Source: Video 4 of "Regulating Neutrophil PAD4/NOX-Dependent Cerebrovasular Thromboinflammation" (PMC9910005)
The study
The authors test what two neutrophil enzymes, PAD4 and NADPH oxidase (NOX), do in neutrophil extracellular trap production in vitro, and in a light/dye model of thrombosis in brain microvessels of living, anaesthetised C57BL/6 and sickle cell transgenic (Townes, STM) mice.

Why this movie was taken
It is an example recording from the light/dye model, in a cerebral venule of an STM mouse, seen by intravital fluorescence microscopy through an open craniotomy. The legend names no inhibitor; whether vehicle was given is not stated. FITC-dextran (150,000 MW) was injected intravenously and circulated for 10 min; its fluorescence appears in greyscale. Platelets and other blood cells carry no label of their own. Epi-illumination (xenon lamp, fluorescein filter) excites the dye and is also the photoactivating light, over about 100 µm of vessel length. Single panel, no scale bar. The printed timer starts near zero; the printed clock runs from 14:08:42 to 14:15:26, about 6 min 44 s.

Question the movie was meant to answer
Do the vessel's contents and blood flow change during illumination and, if so, when and where?

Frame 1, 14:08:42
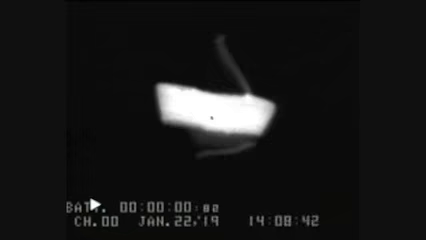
This is a cerebral venule of a living sickle cell mouse, draining blood through an endothelium-lined tube. The 150,000 MW FITC-dextran is too large to cross an intact wall readily, so it marks plasma, while unlabelled red cells, leukocytes and platelets exclude it. A mass of cells that stops on the wall should therefore appear as a dark gap in the plasma signal.

The exciting light is also the injury. In light/dye models generally, excited dye generates reactive oxygen species that damage the endothelium, and platelets then adhere and aggregate. Sickle blood, with its activated endothelium, platelets and neutrophils, is known to favour this, and neutrophil extracellular traps may contribute, though nothing here labels them. In this same model, flow in sickle venules stops in less than half the time needed in non-sickle mice (PMC7697101).

At the start the lumen appears open: dextran fills the lit segment from wall to wall, with no clear wall-attached mass and only a slight irregularity on the side-branch wall, upstream of the branch mouth. Its abrupt ends mark the limits of the lit area, not blockages. A thin side branch meets the venule and another small vessel runs alongside, both dimly dye-filled. The signal is near saturation, so small early aggregates could be hidden, and a single frame cannot show flow.

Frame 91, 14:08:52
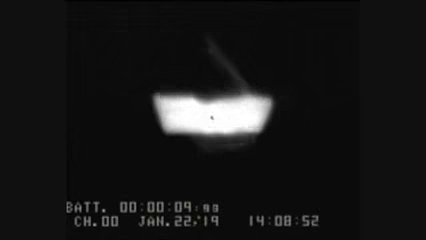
A small cell aggregate has probably begun to form on the venule wall, on the same side as the side branch but well upstream of it, roughly 35 to 40 µm from the branch mouth if the lit length is about 100 µm. There, the slight irregularity becomes a shallow notch that excludes the dextran, clear by about 14:08:48, and then persists while the view is rotated and refocused. That makes it a feature of the vessel rather than the optics. Platelets sticking to photo-injured endothelium are the likeliest cause, since they can adhere within seconds, but unlabelled leukocytes or a local wall indentation would look similar, and refocusing may exaggerate its growth.

The aggregate takes up only about a sixth of the width, so most of the lumen still carries plasma; flow cannot be judged. The side branch's fading coincides with refocusing and does not show lost perfusion.

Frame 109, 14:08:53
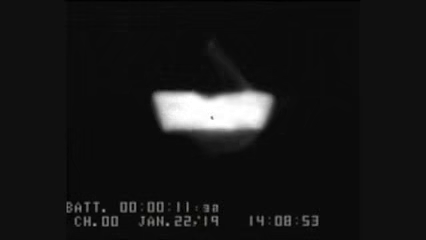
The presumed wall aggregate holds its place and shows no clear growth over these one to two seconds. When the venule passes through sharper focus partway through, the notch becomes better defined, steep on the side away from the branch and sloping gently toward it. This strengthens the case for a real structure at the wall rather than blur, and its softer outline now is a focus effect, not cells detaching. The notch is dim rather than fully black, which would fit a small cell mass covering only part of the vessel's depth, although stray light from the bright lumen could do the same.

The aggregate leaves most of the lumen to plasma. The side branch and the small vessels along the opposite wall also sharpen as dye-filled lines before blurring again, so they still contain plasma. The hazy glow now beside that wall is therefore most likely defocused vessels, not dextran leaking through damaged endothelium. Flow still cannot be judged.

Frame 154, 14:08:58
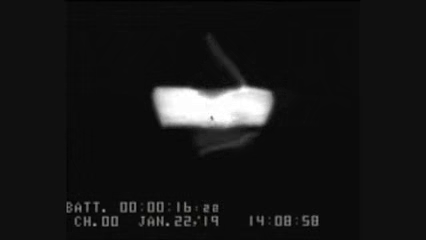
The wall aggregate is probably enlarging into the venule, consistent with more platelets joining those already attached, and it has begun to slide. Its notch in the dextran deepens from about a sixth to nearly a quarter of the lumen's width, and still grows slightly between two similarly sharp moments about two seconds apart, so refocusing is unlikely to be the whole cause. Its deepest point also shifts about 6 µm toward the side branch over these four to five seconds, so the clump is only loosely held and flow is probably dragging it that way.

Within the notch, dim grey material lies between the bright plasma and the approximate original wall line. That favours cells inside the lumen over an inward-bent wall, and the sliding favours it further. Plasma still fills most of the venule, so it is narrowed rather than blocked.

Faint mottling appears near the opposite wall, toward the branch end, but varies too much to call a second aggregate. The side branch and parallel vessel remain dye-filled. Correcting my last note, some haze beside the parallel vessel survives sharper focus, so defocus alone does not explain it; its defined edge fits a deeper vessel, but leakage is not excluded.

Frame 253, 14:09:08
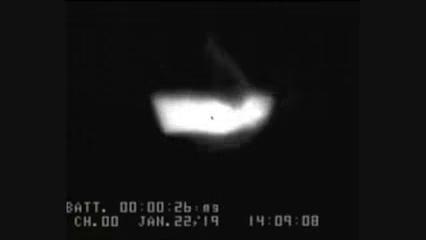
Cell aggregates now occupy both walls of the venule, and they appear to be moving. At 14:08:59 a rounded mass excludes dextran on the wall opposite the side branch. Within about four seconds it shifts toward the branch-side end of the lit segment and a second, lower mound appears behind it. By 14:09:06 they merge into a grey wedge. The earlier mottling was therefore probably the start of this.

The first aggregate also creeps, by very roughly 20 µm if the lit length is about 100 µm, until it nearly reaches the branch mouth. Plasma refills its former site, so the mass slid or remodelled rather than simply growing. Blood flow probably runs toward that end, dragging loosely attached, likely platelet-rich clumps.

Dextran is now confined to a bent channel, roughly half the lumen wide between the two masses, though defocus makes this uncertain. The venule is narrowed but not occluded, and the faded side branch and parallel vessel need not have lost perfusion.

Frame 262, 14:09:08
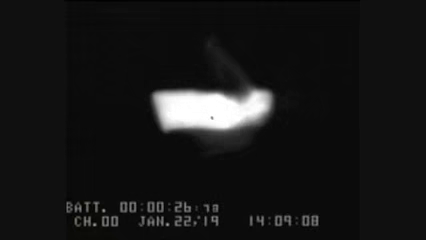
Both presumed cell aggregates persist, with no clear growth or detachment over this interval of less than a second. As the venule shifts slightly and comes into better focus, the mass near the branch mouth still excludes dextran, and so does the wedge on the opposite wall. Their survival through the focus change supports real structures within the lumen. The plasma channel between them remains about half the lumen's width, so the venule is narrowed but still open here. The first mass's tip lies a few micrometres nearer the branch. Its edge is soft, but the step is in line with the steady sliding of the preceding seconds, so flow is probably still pushing it along.

Outside the opposite wall, the haze now reaches farther out and has a faint linear border. That fits the parallel vessel, or a deeper one, at a changed focus better than dextran spreading through tissue, since so abrupt a change would be surprising for a leak. Leakage is still not excluded.

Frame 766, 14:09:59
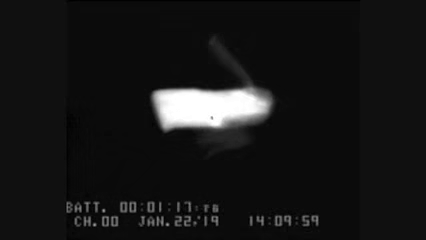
The venule repeatedly forms platelet-rich clumps, sheds them and forms new ones. The first branch-side aggregate rolls over the branch mouth, and by 14:09:17 it excludes dextran from over half the lumen there. It then slides out of the lit segment, and by about 14:09:22 plasma again fills the lumen. This is probably embolisation, and it shows that flow still runs toward the branch end.

A second clump follows. From about 14:09:27 a grey mottled deposit gathers against the opposite wall near mid-segment. At about 14:09:35 it rounds up within the lumen, having probably come off the wall, and within two to three seconds reaches the branch end. It has largely cleared by about 14:09:41. It covers roughly 40 µm in that time, far faster than the first clump's early creep.

The wall stays adhesive. On the branch side a new shallow deposit appears near the first one's site and slides to the branch mouth by about 14:09:55. On the opposite wall, downstream of the detached clump's place, grey material remains and builds a wedge with a steep upstream edge by 14:09:59.

The venule is narrowed downstream but not blocked, and the side branch still contains dye. The haze sharpened into a fixed thin vessel beside a faint, non-spreading band, so progressive leakage looks less likely.

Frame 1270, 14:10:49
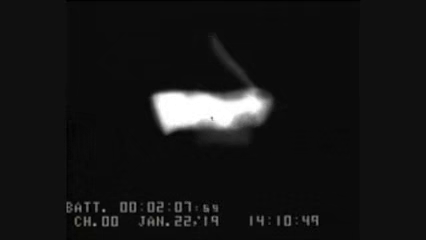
The venule now holds thrombus for longer than it did in the earlier clump-and-shed phase, but the deposits still shift and wear. The wedge on the opposite wall thickens until about 14:10:18, then thins again by roughly a third by 14:10:49, while its upstream edge retreats about 10 µm toward the branch end. Platelet recruitment probably outpaces loss only for a while; erosion or sliding of the wedge under flow then seems to take over.

The branch-side wall accumulates cells again near the first aggregate's site: a shallow indentation grows from about 14:10:15, is clear by 14:10:24 and deeper by 14:10:32. It then spreads toward the branch mouth as grey material, its downstream front advancing about 1 µm per second while its upstream end moves much less. This suggests that the injured endothelium there remains adhesive and keeps feeding the deposit. On the opposite wall, a low mound is also starting upstream of the wedge.

The two masses leave plasma a winding channel, roughly half the lumen's width downstream, so the venule is not visibly occluded. The side branch still contains dye, but this does not establish flow. The band outside the opposite wall does not spread progressively, giving no new sign of leakage.

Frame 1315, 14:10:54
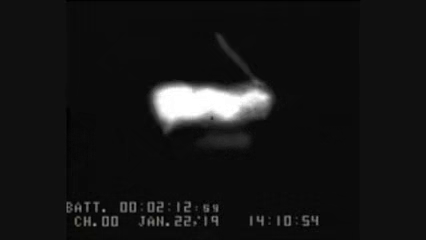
The thrombus on the opposite wall keeps its general position, so no large piece breaks off over these five seconds. Its wedge still excludes dextran after a brief loss of focus. The interval is too short, and the refocusing too large, to tell whether the edge still creeps slowly downstream or has become firmly fixed. That edge looks gentler at the end, but the venule's walls blur as the side branch sharpens, so shedding or reshaping cannot be inferred.

Upstream of the main masses, the branch-side wall may be gaining a small deposit: a slight nick present at the start becomes a clearer notch, close to where the first aggregate formed. The low mound on the opposite wall also persists, favouring a real deposit there. Both are probably platelet-rich, but their apparent growth is within what refocusing could produce.

Plasma still forms a continuous winding channel, so the venule is narrowed rather than visibly occluded. With the focus changed, a dark gap separates the outer band from the venule, supporting a separate vessel rather than a leak.

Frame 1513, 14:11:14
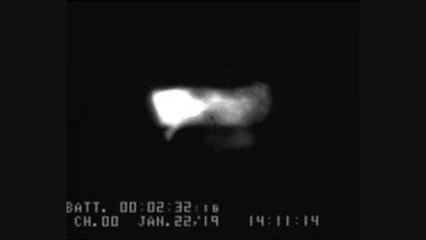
The venule has probably gone from narrowed to nearly occluded, as thrombus closes in from both walls and packs the lumen downstream. Between about 14:11:00 and 14:11:08 the dextran signal in the downstream half falls from near saturation to mottled grey. The small upstream deposits I was unsure of now look real: they form a waist at which bright plasma tapers to a point, about halfway along the lit segment. Growth of platelet-rich aggregates, perhaps trapping red cells and leukocytes, would displace plasma this way. If flow has slowed, unreplenished dye bleaching under the light would add to the dimming.

A faint grey path beyond the tip, and a bright tongue that lengthens again by 14:11:10, suggest some plasma may still get through, so complete occlusion is not established. Upstream plasma stays bright, perhaps because it is still exchanged, possibly through the small branch sharpening there on the opposite wall. The original side branch disappears, but the changed focus prevents calling it unperfused.

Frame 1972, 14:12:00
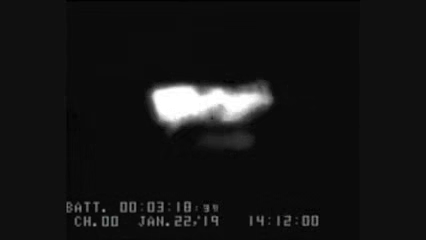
The venule stays nearly occluded for about 40 seconds and then partly reopens within two seconds. The upstream plasma stays bright up to a ragged front at the waist. Downstream, the dextran holds a steady grey until about 14:11:35 instead of continuing its fast fade, so a little fresh plasma probably still seeped through to offset bleaching. It then dims further by about 14:11:42, as if that leak weakened.

A brighter thread crosses the waist by 14:11:52, but at about 14:11:54 grey patches, probably loose cells carried in, fill the waist and the lumen beyond is at its dimmest. They clear, a bright thread reappears, and between about 14:11:55 and 14:11:57 near-saturated plasma runs in a winding channel toward the branch end, still there at 14:12:00. The upstream small branch does not brighten, so a general rise in brightness is unlikely. Upstream pressure probably pushed a weak part of the plug through, though no fragment can be followed downstream.

The remaining deposits still indent both walls at the waist and exclude dextran near the branch mouth and on the opposite wall downstream, so the vessel remains narrowed.

This rapid refill revises my last note: much of the downstream grey was probably slow-moving, bleached plasma mixed with loose cells rather than solid thrombus. The outer band dims and recovers too, which could reflect shared perfusion or scattered light.

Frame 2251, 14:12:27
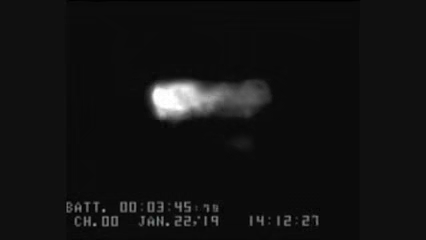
The venule's reopening is short-lived: flow continues for roughly 15 seconds, then probably almost stops again. The bright channel to the branch end stays continuous to about 14:12:13; a modest dip around 14:12:04 comes partly with loss of focus and does not show the path closing. Meanwhile a grey deposit on the opposite wall just beyond the waist spreads some 15 to 20 µm toward the branch end and squeezes the channel. From about 14:12:13 the dextran downstream fades, to roughly a third within about 13 seconds, while upstream plasma stays near saturation until 14:12:23, ending at a front around the waist. That spreading deposit, new platelets at the waist or a shifting plug could cut off supply and leave trapped dextran to bleach.

By 14:12:27 the upstream plasma has also become mottled, with grey patches inside it. Stasis may now be spreading upstream, or cells may be packing behind the plug. Focus also changes there, so this is less certain than the downstream fading.

The downstream lumen is now an almost even grey across its width, making deposits hard to separate from dimmed plasma; complete occlusion is not shown. The outer band fades with the downstream half while the upstream half is still bright, which fits either shared perfusion or scattered light from that stretch.

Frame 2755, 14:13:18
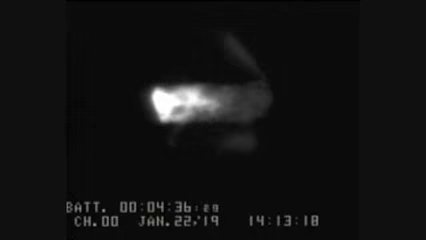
The venule's downstream half now gets almost no fresh plasma for about 50 seconds, while blood upstream still moves. The downstream plasma fades until about 14:13:07 with no bright refill, so the plug at the waist probably passes little fresh dextran. The slight brightening there at 14:13:08 comes with a sudden lift of the whole picture, so it is not renewed flow.

Upstream, the near-saturated plasma retreats to the entrance of the lit segment by 14:12:36, is weakest around 14:12:53, then recovers as a tongue tapering toward the waist. Grey patches, probably loose cells, rearrange within this plasma in less than a second. From about 14:13:07 a dark one can be followed toward the waist at roughly 6 µm per second. The movements that can be followed all run forward, so pressure is probably pushing blood in by pulses, through a slow leak or into the small upstream branch. A compact dark body near the opposite wall at 14:13:18 is therefore as likely a passing clump as new thrombus.

The side branch shows by 14:12:45, before that lift, so it still contains dye. The outer band and upstream branch stand out at the lift itself; this says nothing about their perfusion and does not settle whether the band is a vessel or scattered light.

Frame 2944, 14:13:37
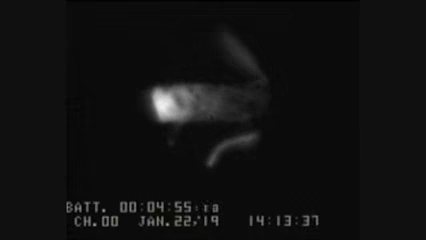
The venule's blood is now slow enough all the way to the entrance for its patches to be followed, and fresh plasma reaches it only in small pushes. The upstream dextran falls from near saturation to mottled grey by about 14:13:28, as expected if trapped dye bleaches among slow-moving unlabelled cells. A thin bright strip then appears at the entrance and widens over about seven seconds to roughly a quarter of the lit length. Unbleached plasma is probably creeping in from the dark part of the vessel. Ahead of it a band of dim, cell-rich plasma is carried toward the waist at very roughly 3 µm per second. Beyond the waist the lumen fades further, with no bright refill, so any seepage through the plug is slow and brings mostly bleached plasma.

The compact dark body near the upstream small branch gives way to shifting patches, so it was probably loose cells rather than firm thrombus.

Outside the opposite wall, refocusing resolves the blurred band into a slender, curved vessel with clean edges. This makes leakage unlikely there and shows that it still contains dye.

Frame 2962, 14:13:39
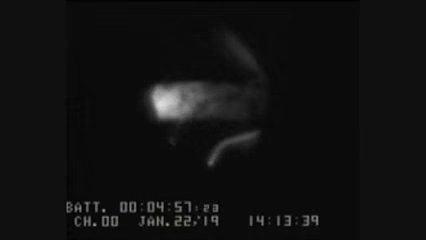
The venule's entrance still receives a slow creep of plasma, while the stretch beyond gets no visible refill. The brightest dextran and the grey zone at its leading edge extend modestly toward the waist over these two seconds, and a dark patch at that edge, probably loose unlabelled cells, appears to be carried the same way. If it is a single patch, and the lit length is about 100 µm, it moves at roughly 2 to 3 µm per second. Blood in healthy mouse cortical venules elsewhere averages about 2.4 mm per second along the centre line (PMC10362155), on the order of a thousand times faster. A brief loss of focus partway through makes the distance approximate, but the advance is still there when the walls sharpen again.

Past this front, the downstream lumen neither brightens nor clearly dims further. That fits upstream pressure nudging unbleached plasma and cells against a column that is nearly blocked, perhaps with a little leaking or compacting ahead of it. The slender parallel vessel keeps its dye and clean edges, giving no new sign of leakage.

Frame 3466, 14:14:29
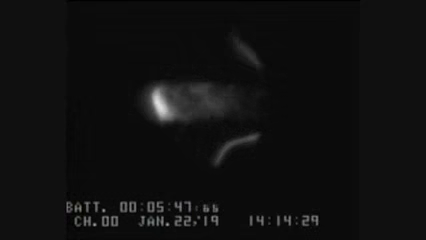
The venule remains nearly blocked, but its column still creeps through the former waist in weak, intermittent pushes. After 14:13:42 plasma that had gathered at the entrance is carried forward as a soft tongue, and by about 14:13:51 its tip lies near 60% of the lit length, just past where the deposits narrowed the lumen. It moves at about 3 to 4 µm per second and fades as it goes, so the plug probably leaks slowly rather than sealing the vessel. Behind it, dextran at the entrance weakens by 14:13:47, brightens at 14:13:56, then evens out to grey by 14:14:04.

By 14:14:21 the upstream dextran is dim with small dark spots, perhaps unlabelled cells in bleaching, nearly stagnant plasma. At 14:14:29 a narrow bright strip returns at the entrance, probably unbleached plasma nudged in from the dark part of the vessel, while the column ahead is dimmer still. Farther downstream, the lumen fades almost to background without a bright refill.

The slender parallel vessel keeps its signal, arguing against general lamp dimming and suggesting it still receives dye. The original side branch also retains dextran, but its flow remains unproven.

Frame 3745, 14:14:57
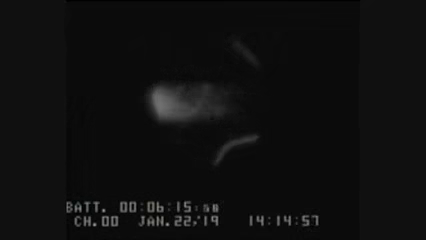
The venule takes in one more small push of plasma, then nearly stalls again. The narrow dextran strip at its entrance broadens within about five seconds, and by 14:14:38 it has become a tongue reaching roughly a third of the lit length. After that the front barely moves while the tongue fades, as expected if the newly arrived dye bleaches without being replaced. Upstream pressure probably compresses or slightly shifts a nearly blocked column, since no plasma visibly refills the lumen beyond the waist.

The tongue runs farther along the wall opposite the original side branch, while the branch-side lumen stays mottled and darker. Packed cells or thrombus probably leave the easier path along that opposite wall, though dimmed plasma could look similar.

The slender parallel vessel now dims too, despite keeping sharp edges, and the side branch fades. Their exchange may be slowing, but a drop in illumination is also possible, so my last note's argument against lamp dimming no longer holds for this interval.

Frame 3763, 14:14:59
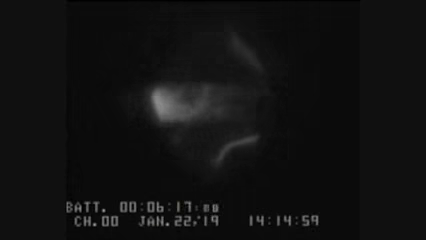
The venule stays nearly stalled: the plasma tongue holds its front at about a third of the lit length over these two seconds, so no new push enters. Faint grey now shows in the lumen beyond it, toward the branch end, but the tissue background rises at the same time and the side branch looks longer and broader. A change in lighting, camera level or focus explains this better than plasma breaking through the plug. The downstream lumen therefore probably still holds a little trapped, bleached dextran that was previously too dim to see.

Within the tongue, a dark patch against the branch-side wall is now clearer, bounded by plasma along the opposite wall and by a faint curved rim on its downstream side. It stays in place, consistent with packed cells or thrombus that fresh plasma has to skirt, although dimmer plasma remains possible.

The slender parallel vessel keeps its dye. This general lift in brightness makes it likelier that some of the dimming in my last note was optical, not slowing exchange.

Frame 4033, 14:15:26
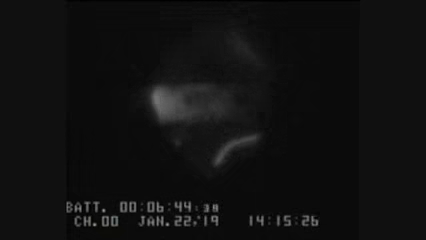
The venule ends the recording nearly stalled but not completely still. From 14:14:59 to 14:15:08 a thin streak of plasma winds past the dark patch and reaches a little beyond halfway along the lit segment. It advances by very roughly one micrometre per second if that length is about 100 µm. The streak then spreads into a soft grey column, and by 14:15:26 the brightest dextran has shrunk back to the entrance. Weak upstream pressure probably squeezes some plasma between packed cells, where it mixes and bleaches because little follows it. The dark patch breaks into smaller, shifting dark areas, so it was probably at least partly loose cells rather than the fixed mass I favoured.

Some seepage past the former waist is likely, but no bright channel reaches the branch end, unlike the refill at 14:12:00. The slender parallel vessel brightens and stays clearly outlined, though slightly softer at the end, so it still contains dye. The side branch fades as focus changes, so lost perfusion there cannot be inferred.

Overall, this venule formed and shed wall aggregates, narrowed, briefly reopened, then stayed nearly blocked with micrometre-per-second creep; complete occlusion is not shown.

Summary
Light-excited dye probably injures the venule's endothelium, making it adhesive to platelets and other blood cells. These cells are unlabelled, so deposits appear as gaps in the dextran-filled plasma. The lumen starts open at 14:08:42, and a wall notch is clear by about 14:08:48. The early clumps are mobile: the first slides downstream at about 1 µm per second at first, then faster, and leaves the lit segment by about 14:09:22. A second comes off the opposite wall at about 14:09:35 and is carried to the branch end within seconds, so both probably embolise. From about 14:10 the deposits last longer. From about 14:10:55 a deposit near the first one's site stays put, and with the opposite mound it forms a waist; downstream plasma dims by 14:11:08, so flow probably slows severely. The plug yields at about 14:11:56 and a bright channel reaches the branch end until about 14:12:13. Then downstream plasma fades without a bright refill, as expected if trapped dextran bleaches. Later plasma enters in weak forward pushes of a few micrometres per second, slowing to about 1 µm per second by 14:15.

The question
Yes for contents, and largely yes for flow, though flow is only inferred. Deposits begin within about six seconds, on the branch-side wall upstream of the side branch, and occupy both walls by 14:09:08. Carried clumps show flow toward the branch end. Flow falters at mid-segment from about 14:11, recovers from about 14:11:56 to 14:12:13, then nearly stops. The legend describes complete cessation of flow; here a slow creep is still visible in the last half minute, so its exact time is not established. The 6 min 44 s duration resembles cessation times reported for sickle venules in this model, 6.5 ± 0.4 min against 15.1 ± 1.2 min in non-sickle mice (PMC7697101). Bleaching, refocusing and two sudden brightness steps, at 14:13:08 and 14:14:58, confound late brightness. One recording cannot show effects of sickle disease, PAD4, NOX or extracellular traps.

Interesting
1. Deposits form repeatedly near one stretch of branch-side wall, about 40 µm upstream of the branch mouth: by 14:08:48, around 14:09:35, from 14:10:15, and from 14:10:55, when the deposit stays and becomes the waist. A local patch of damaged or activated endothelium may seed them until slower flow or firmer attachment lets one stay. Moderate confidence in the repeated site, because the wall was slightly irregular there from the start; low in the cause. Map labelled platelets, P-selectin and flow along the wall.

2. The near-blocked venule reopens within two seconds, just after grey patches fill the waist, then stalls again. The plug may be weak, or loosely packed cells may shift under upstream pressure. Good confidence in reopening, low in the cause. Image labelled platelets, fibrin, red cells and extracellular DNA together, and test whether altering fibrin or DNA changes reopening.

3. The slender parallel vessel still contains dye at 14:15:26 with a fairly clear outline, while the venule has dimmed greatly. Its flow, endothelium or light dose may protect it. Confident that it retains dye, unsure that it is perfused. Measure its red-cell velocity, identify its vessel type and match the light dose.

